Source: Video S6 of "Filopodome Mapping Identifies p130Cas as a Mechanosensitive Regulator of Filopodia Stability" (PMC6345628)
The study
The authors use super-resolution and live imaging to map where adhesion- and migration-linked proteins sit within filopodia, thin actin-rich protrusions that probe the extracellular matrix. Most of the mapping uses filopodia induced by the motor protein myosin-X (MYO10), which also serves to mark filopodia tips.

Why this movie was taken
To compare filopodia in cells expressing two different filopodia-inducing proteins. Live U2OS osteosarcoma cells on fibronectin, imaged with an Airyscan confocal microscope. Top row: FMNL3-GFP (a formin; green). Bottom row: MYO10-GFP (green). In both, F-actin is labelled with Lifeact-mTurquoise2 (magenta). Left panels show the wider field; the white box is magnified on the right. The printed clock runs from 00:10 to 09:10, read here as min:s, which gives about 5 s per frame over 109 frames; the unit is not stated. Scale bar 10 µm (left panels).

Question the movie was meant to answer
How do filopodia in FMNL3- and MYO10-expressing cells move and persist over time, and do the two differ?

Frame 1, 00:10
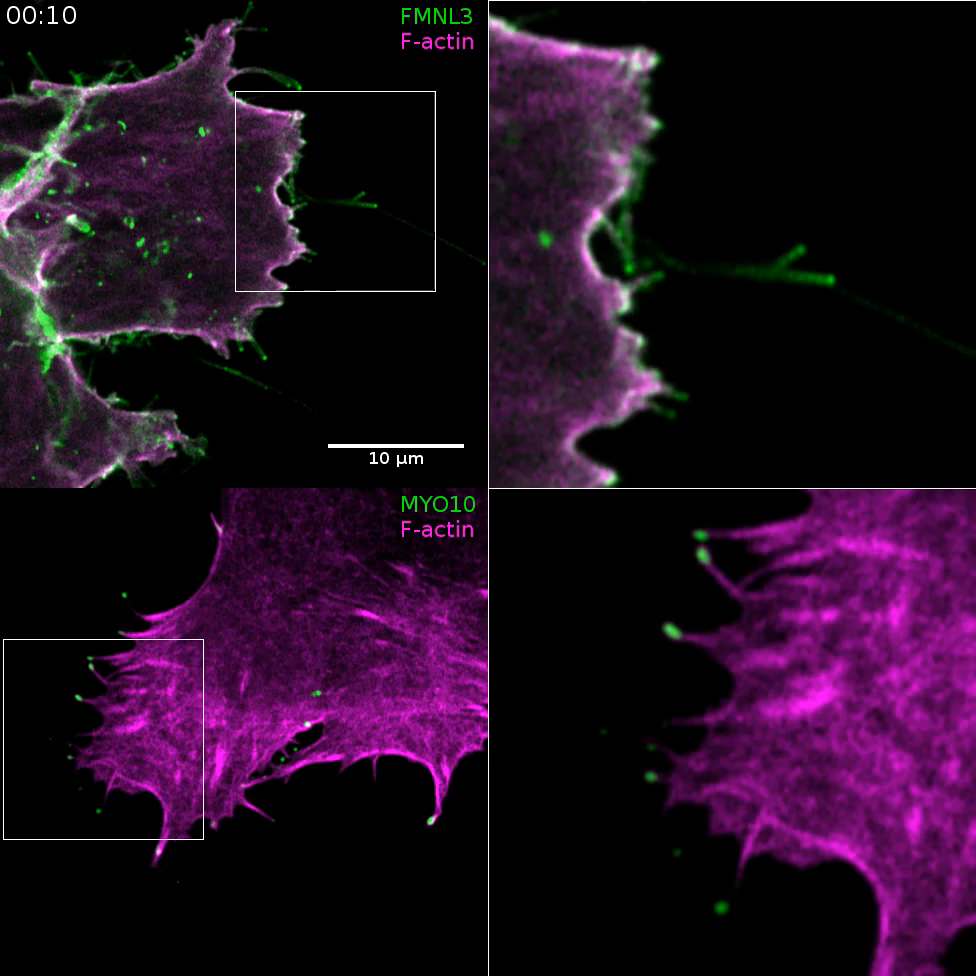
Filopodia are narrow membrane fingers around parallel actin bundles, with the filaments' growing barbed ends at the tip. Their length reflects tip polymerization against retrograde flow and disassembly, and integrin adhesions can tether them to fibronectin. The two inducers act differently: FMNL3 is a formin that promotes actin assembly and binds membrane, whereas MYO10 is a motor that walks toward barbed ends, binds integrins and, in other work, helps activate them at the tip (PMC8456781). The experiment asks whether these two routes yield filopodia that move and persist differently.

In the FMNL3 cell, the formin lines the cell edge and whole filopodial shafts, fills a cell–cell contact, and marks internal puncta that are probably vesicles. One forked protrusion reaches about 6 µm from the edge, with a fainter thread continuing beyond it. Lifeact is barely detectable there, so its actin core is either sparse or too dim to register.

In the MYO10 cell, the motor is concentrated in compact tip caps, on actin-rich shafts mostly a few micrometres long, several continuous with bundles inside the lamella. This fits delivery to barbed ends. A few MYO10 spots lie beyond the edge without visible actin; they could cap very thin filopodia or be remnants left on the substrate. One frame cannot show which protrusions are anchored.

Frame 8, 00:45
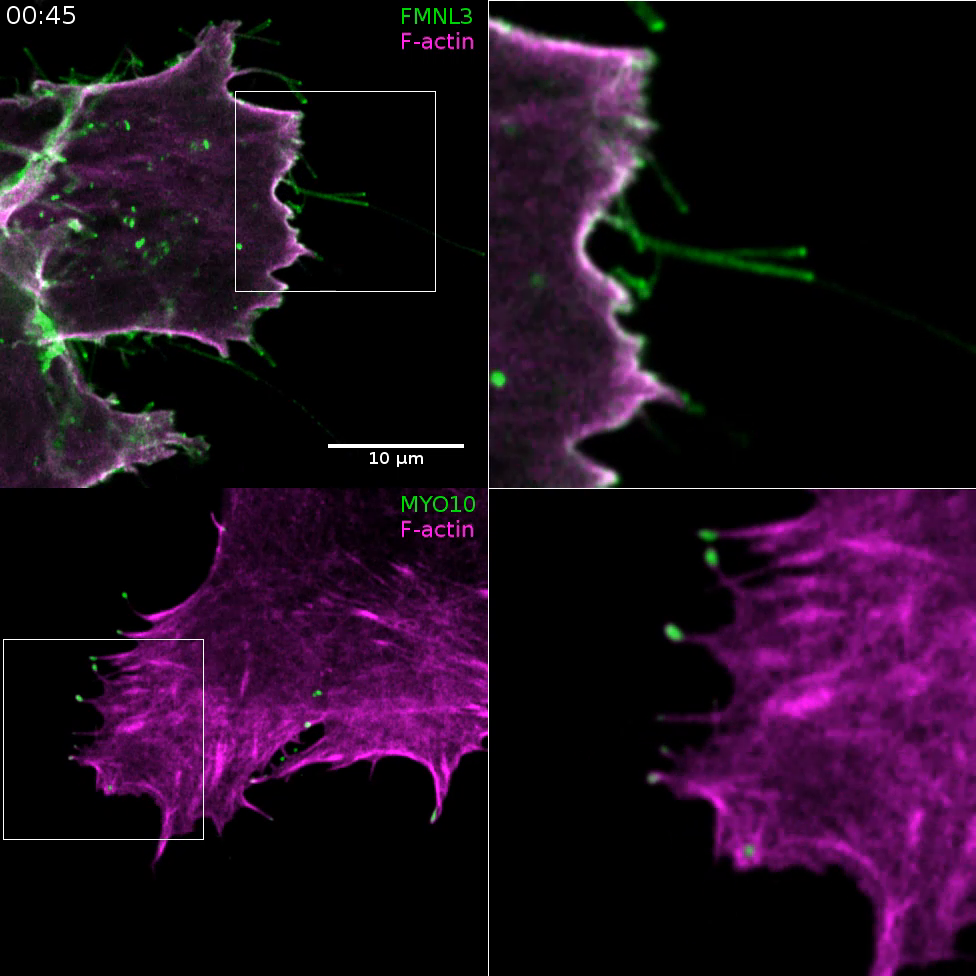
The two sets of filopodia begin to diverge. In the MYO10 cell, most tips along the side stay within about 0.3 µm of where they were, as expected for filopodia tethered to fibronectin, though no adhesion marker shows this. Two filopodia at the lower edge behave differently, and in opposite directions. One MYO10 cap moves steadily inward about 2 µm in 35 s, its actin shaft shortening until the cap meets the lamella; disassembly plus retrograde flow outpacing tip assembly would do this. A neighbouring isolated spot instead runs outward about 2 µm between 00:15 and 00:30, roughly 0.14 µm/s, ahead of a lengthening actin spike, then is lost by 00:40. Both were isolated spots I described earlier, so they marked live filopodia, not remnants. The edge there also draws in, and F-actin gathers.

In the FMNL3 cell, shafts swing more than they shorten. The forked protrusion's upper tip stays within about 0.2 µm while its shaft pivots, and the lower prong draws back about 0.6 µm, bringing the split nearer the cell. This suggests two filopodia peeling apart rather than one branching. Another slender filopodium now swings out from the edge beside it. Shafts can thus sweep while a tip holds, though movement through the focal plane could explain some appearances and brightening.

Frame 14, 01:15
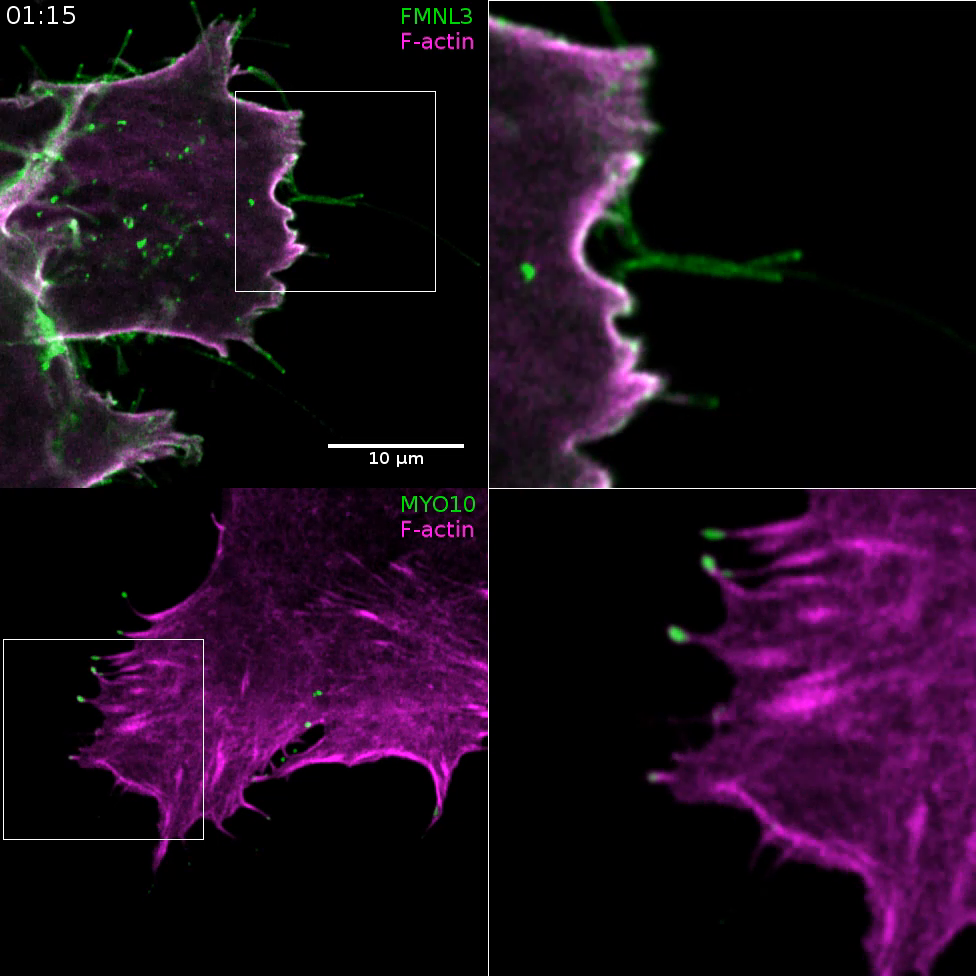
In the MYO10 cell, persistence does not simply track how much motor sits at the tip. The three strongly capped filopodia along the side barely move. Of the two weakly capped ones just below, one withdraws about 1.7 µm, mostly in the last 15 s, and its neighbour fades into the edge. More MYO10 could mean firmer attachment, because MYO10 promotes integrin activation at tips in other work (PMC8456781), or a stable filopodium may simply accumulate more motor. But the lower-edge filopodium retracted with a cap about as bright as the steady ones, so motor amount alone cannot decide the outcome. That cap now slides a further 0.9 µm or so inward and fades, and the corner pulls in to leave a smooth, actin-rich edge with fine spikes, probably retraction fibres. A small new MYO10 spot also appears on a bundle beside an upper cap.

FMNL3 filopodia turn over and rearrange: a slender one vanishes, while another sweeps in near the lower edge, then dims and remains short. The forked pair rejoins along most of its length, moving the split outward while the lower prong slides back about 0.9 µm; this supports two laterally associating filopodia rather than a branch. Focal drift could still mimic some losses.

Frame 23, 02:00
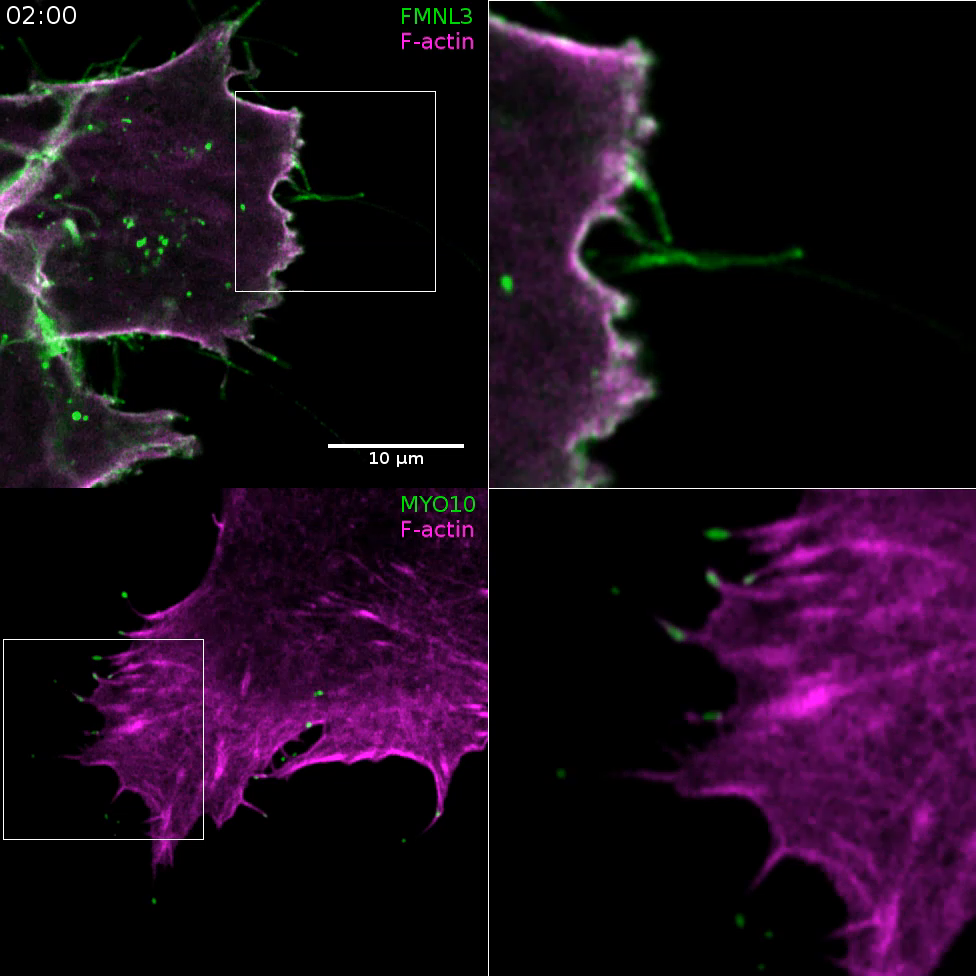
MYO10 filopodia restart growth after stalling or withdrawing, so neither state is the end of a filopodium. The lowest side cap, steady until 01:15, fades in place by 01:50 while actin grows out past it; a MYO10 spot appears about 2.7 µm farther out and brightens by 02:00. The third strongly capped filopodium does the same: its cap dims, a thin actin thread emerges, and a small MYO10 spot advances ahead at roughly 0.1 µm/s. Part of each resident pool probably moves on with the new tip; repeated extension from a paused MYO10 tip is known in other cells (PMC5651867). A bright, steady cap can thus be a pause. The weakly capped filopodium that had withdrawn carries a MYO10 spot about 2 µm out again by 01:35, which then withdraws, mostly in the last 10 s. Beyond the retracted corner, a MYO10 spot returns from about 01:20 with an actin spike pointing at it, and the lower edge retracts into arcs between spikes, as tension between anchored points would produce.

In the FMNL3 cell, the fork closes as its lower prong slides back along its partner. The upper tip has barely moved, so it may be tethered. A new filopodium appears from the adjacent lobe by 01:50, while the short lower one disappears.

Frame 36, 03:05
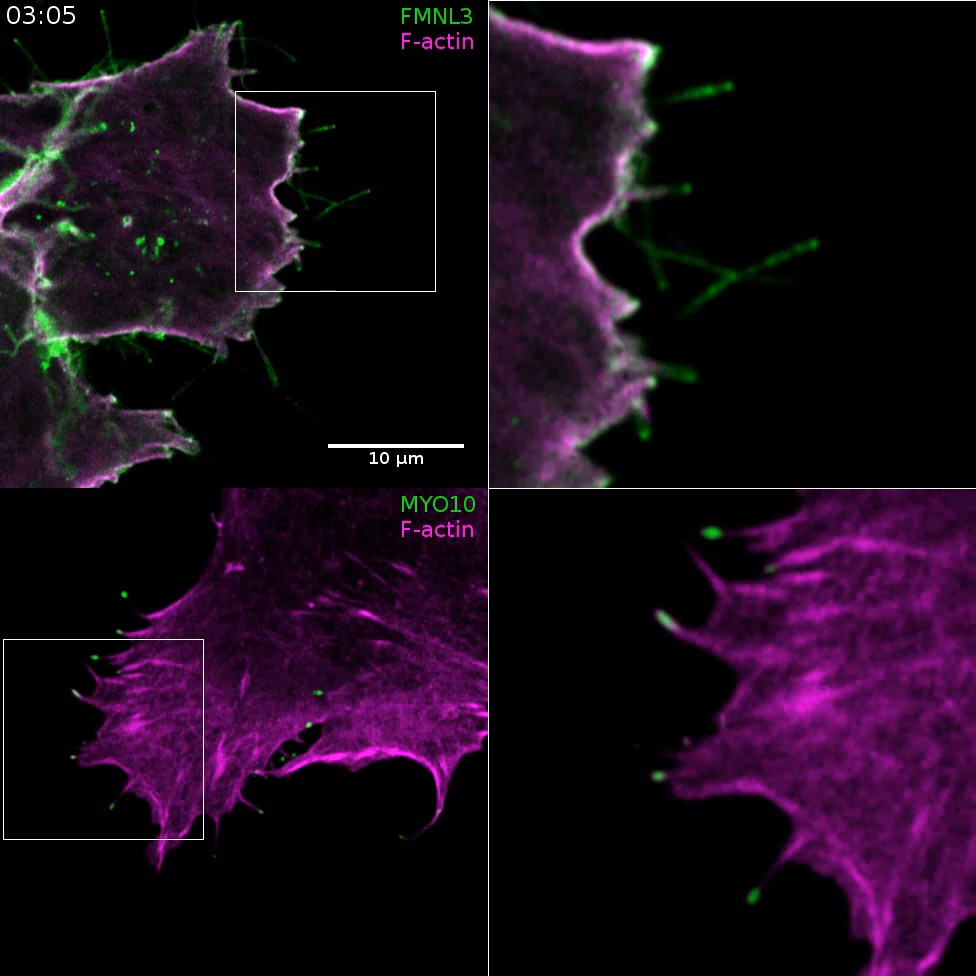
MYO10 filopodia cycle between extension and withdrawal, and withdrawing tips keep or rebuild their caps. The filopodium that had reached farthest from the lower part of the side retracts about 3 µm, steadily at roughly 0.05 µm/s. Its cap brightens and then stalls just outside the lamella by 02:55. Retrograde flow probably outpaced tip assembly, and a new balance or an adhesion may have stopped it. The third strongly capped filopodium rebuilds a bright cap after sending its small spot ahead. The second ends as an actin thread without a cap, after a MYO10 spot appeared transiently beyond it, so actin can briefly outlast the motor. The top cap barely moves.

In the FMNL3 cell, the joined filopodia slide apart into a clear crossing, confirming two filopodia. I wrongly assigned the long faint thread to the bright tip: it continues the one rooted higher on the edge, and has largely faded by 03:05. At least three short filopodia emerge nearby from about 02:20, some with Lifeact at the base, so new initiation is active here.

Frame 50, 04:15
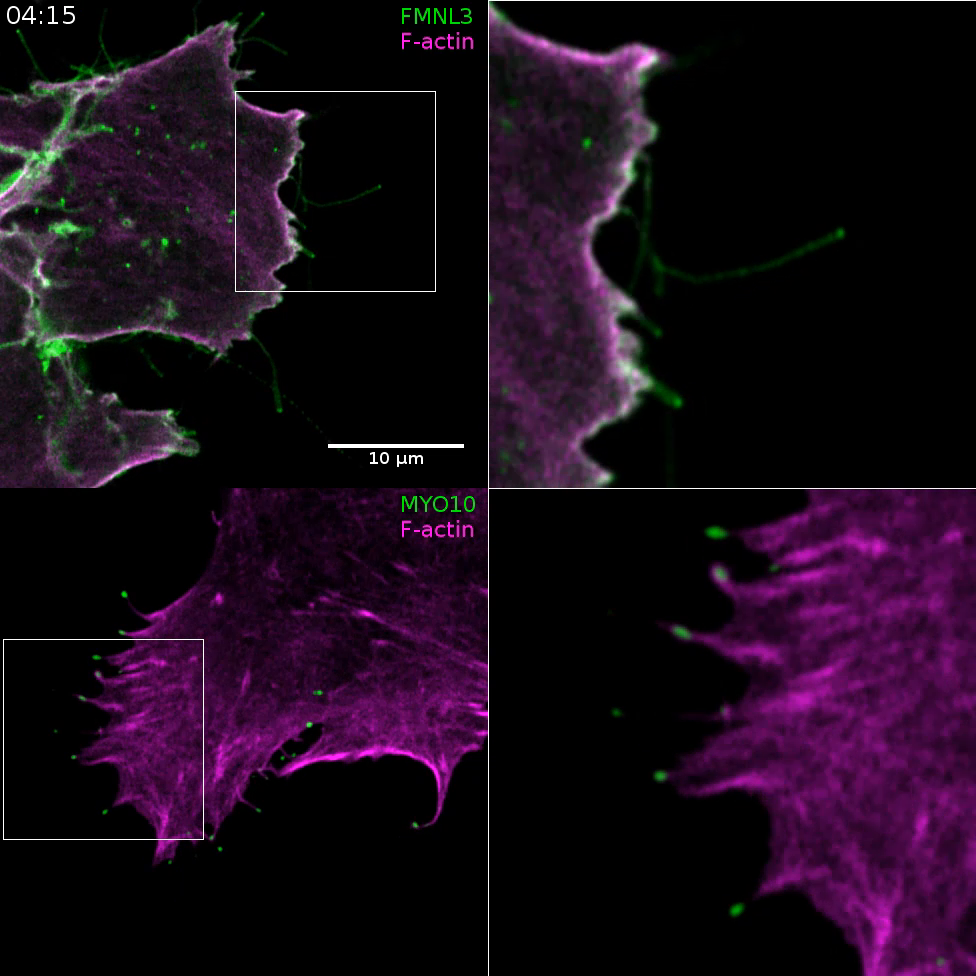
In the MYO10 cell, the second filopodium regains its cap, then retreats. Its bare actin thread bends toward the top filopodium, carries a MYO10 tip beside it by 03:50, then shortens about 1.3 µm in 25 s, near the earlier withdrawal rate. The motor was either redelivered or out of focus, weakening my claim that actin outlasts it. The lower filopodium creeps inward, then its cap jumps about 1.4 µm outward between 03:50 and 04:05, visible actin lagging behind. Between these, a new MYO10 spot appears about 3 µm beyond the edge with faint actin behind it, favouring a very thin filopodium. The top and fourth caps hold, probably anchored.

In the FMNL3 cell, the long filopodium bends and its tip swings, then advances about 1 µm, arguing against firm tip tethering. Its shaft now curves toward those rooted higher, so my lower-root assignment is uncertain. The uppermost filopodium persists, then dims along its whole length within 10 s, more like leaving focus than retraction.

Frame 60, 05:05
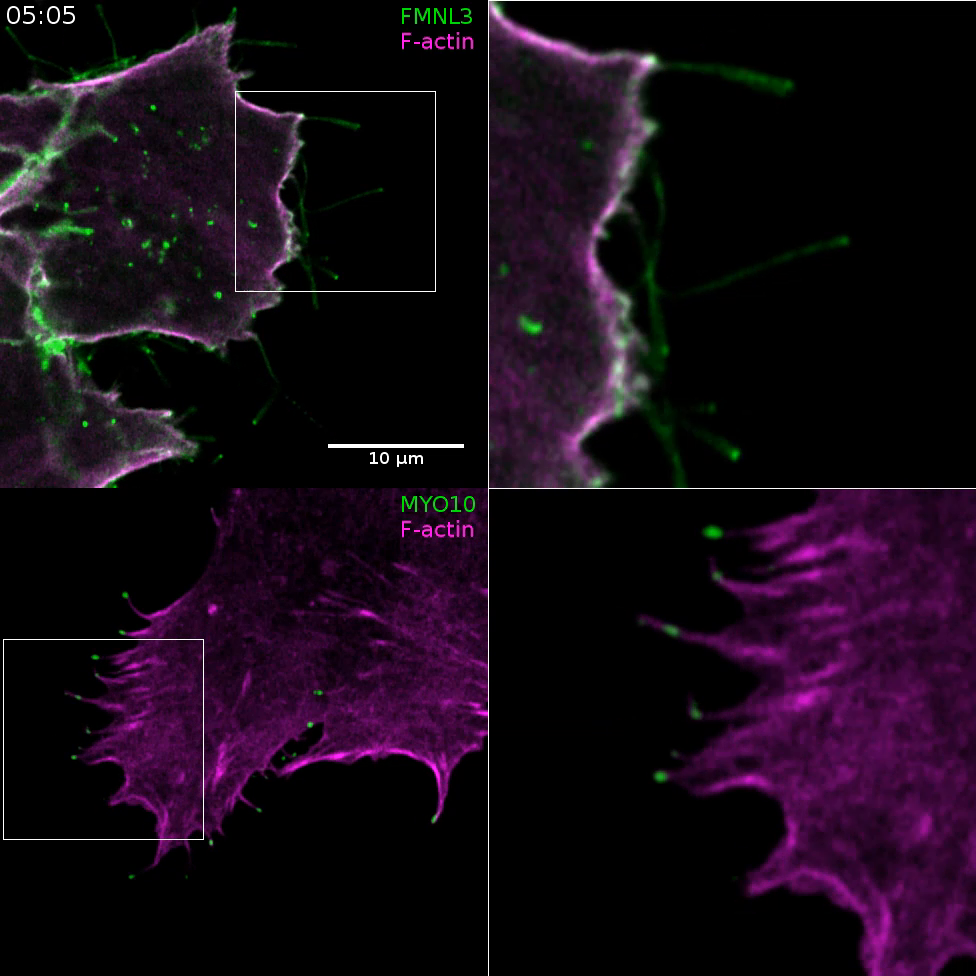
FMNL3 filopodia keep pivoting around their roots. The upper-corner one swings roughly 30° between 04:30 and 05:05, dimming along its whole length midway before brightening again. This supports my focus reading: it probably waves freely above the substrate. Lower down, a long, bright filopodium appears within 10 s, then fades by 04:50, and two differently angled ones are visible there at 05:05. The long filopodium straightens while its tip stays within about 0.3 µm, so I dismissed tethering too readily; attachment may be intermittent.

In the MYO10 cell, the third filopodium carries two motor pools. Its distal spot draws in about 1 µm while actin becomes visible behind it, and its resident cap edges outward only about 0.3 µm. This supports distal spots marking thin filopodia. The isolated spot below vanishes by 04:50 as a cap appears nearer the edge, through rapid retraction or separate growth. The second filopodium's cap weakens and its actin bends, while the corner loses its cap and recedes into actin-rich arcs. The top cap holds, probably anchored.

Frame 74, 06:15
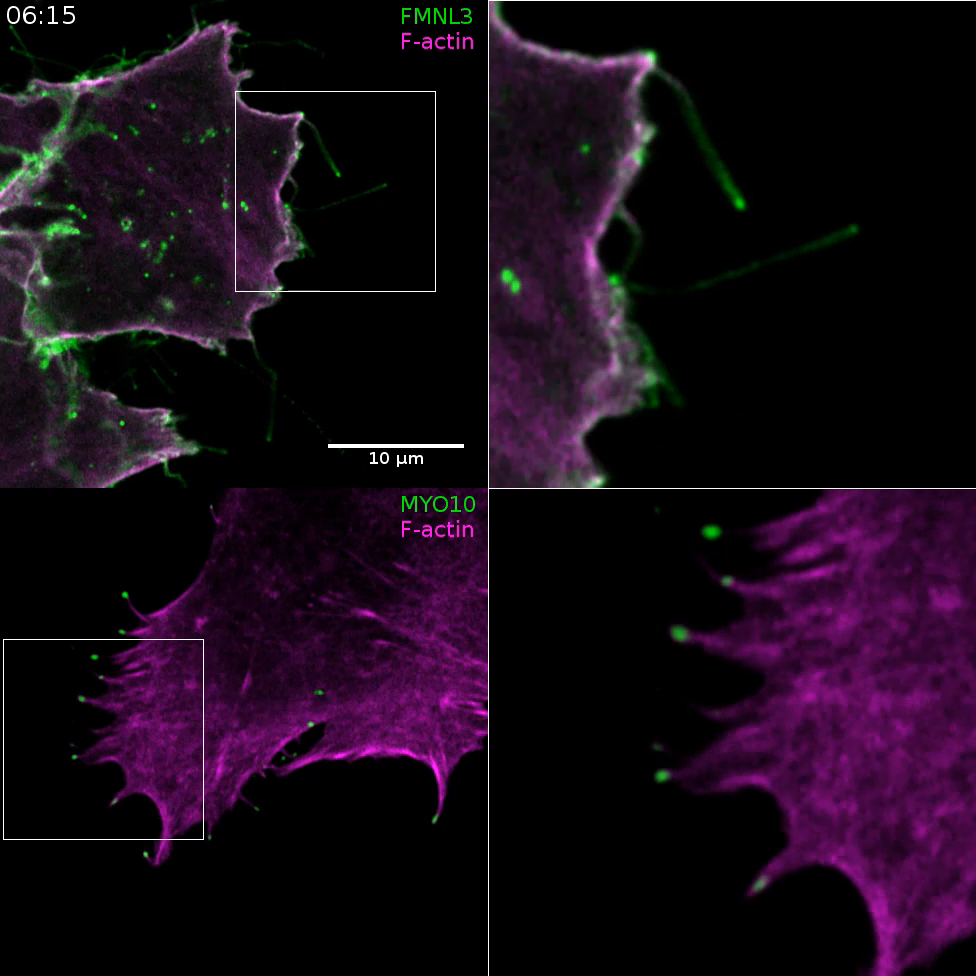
In the FMNL3 cell, the upper-corner filopodium hinges near its base: after dimming, it swings roughly 40° toward the lower edge between 05:50 and 06:15, carrying its tip almost 4 µm in all. A firmly attached tip could not do this, so flow or forces at the root probably move it. The long filopodium beside it drifts far less: its tip draws back about 0.6 µm by 05:20, pauses, then edges out about 0.8 µm after 05:50. Attachment may therefore differ even between neighbours. The lower cluster shortens or leaves focus.

MYO10 filopodia move mainly along their axes. The third filopodium's distal spot withdraws into its resident cap by 05:30, leaving one brighter cap, as if the two pools merged; it then creeps inward about 0.3 µm. Beside the second filopodium's cap, a thin actin thread reaches out, and by 06:00 a dim MYO10 spot lies almost 3 µm beyond. A thin filopodium by the lowest steady side cap extends about 1.6 µm, then withdraws about 1 µm. The cap between them fades, leaving actin. The corner draws into a spike that gains MYO10 by 06:15, perhaps seeding regrowth. The top and lowest side caps hold, probably anchored.

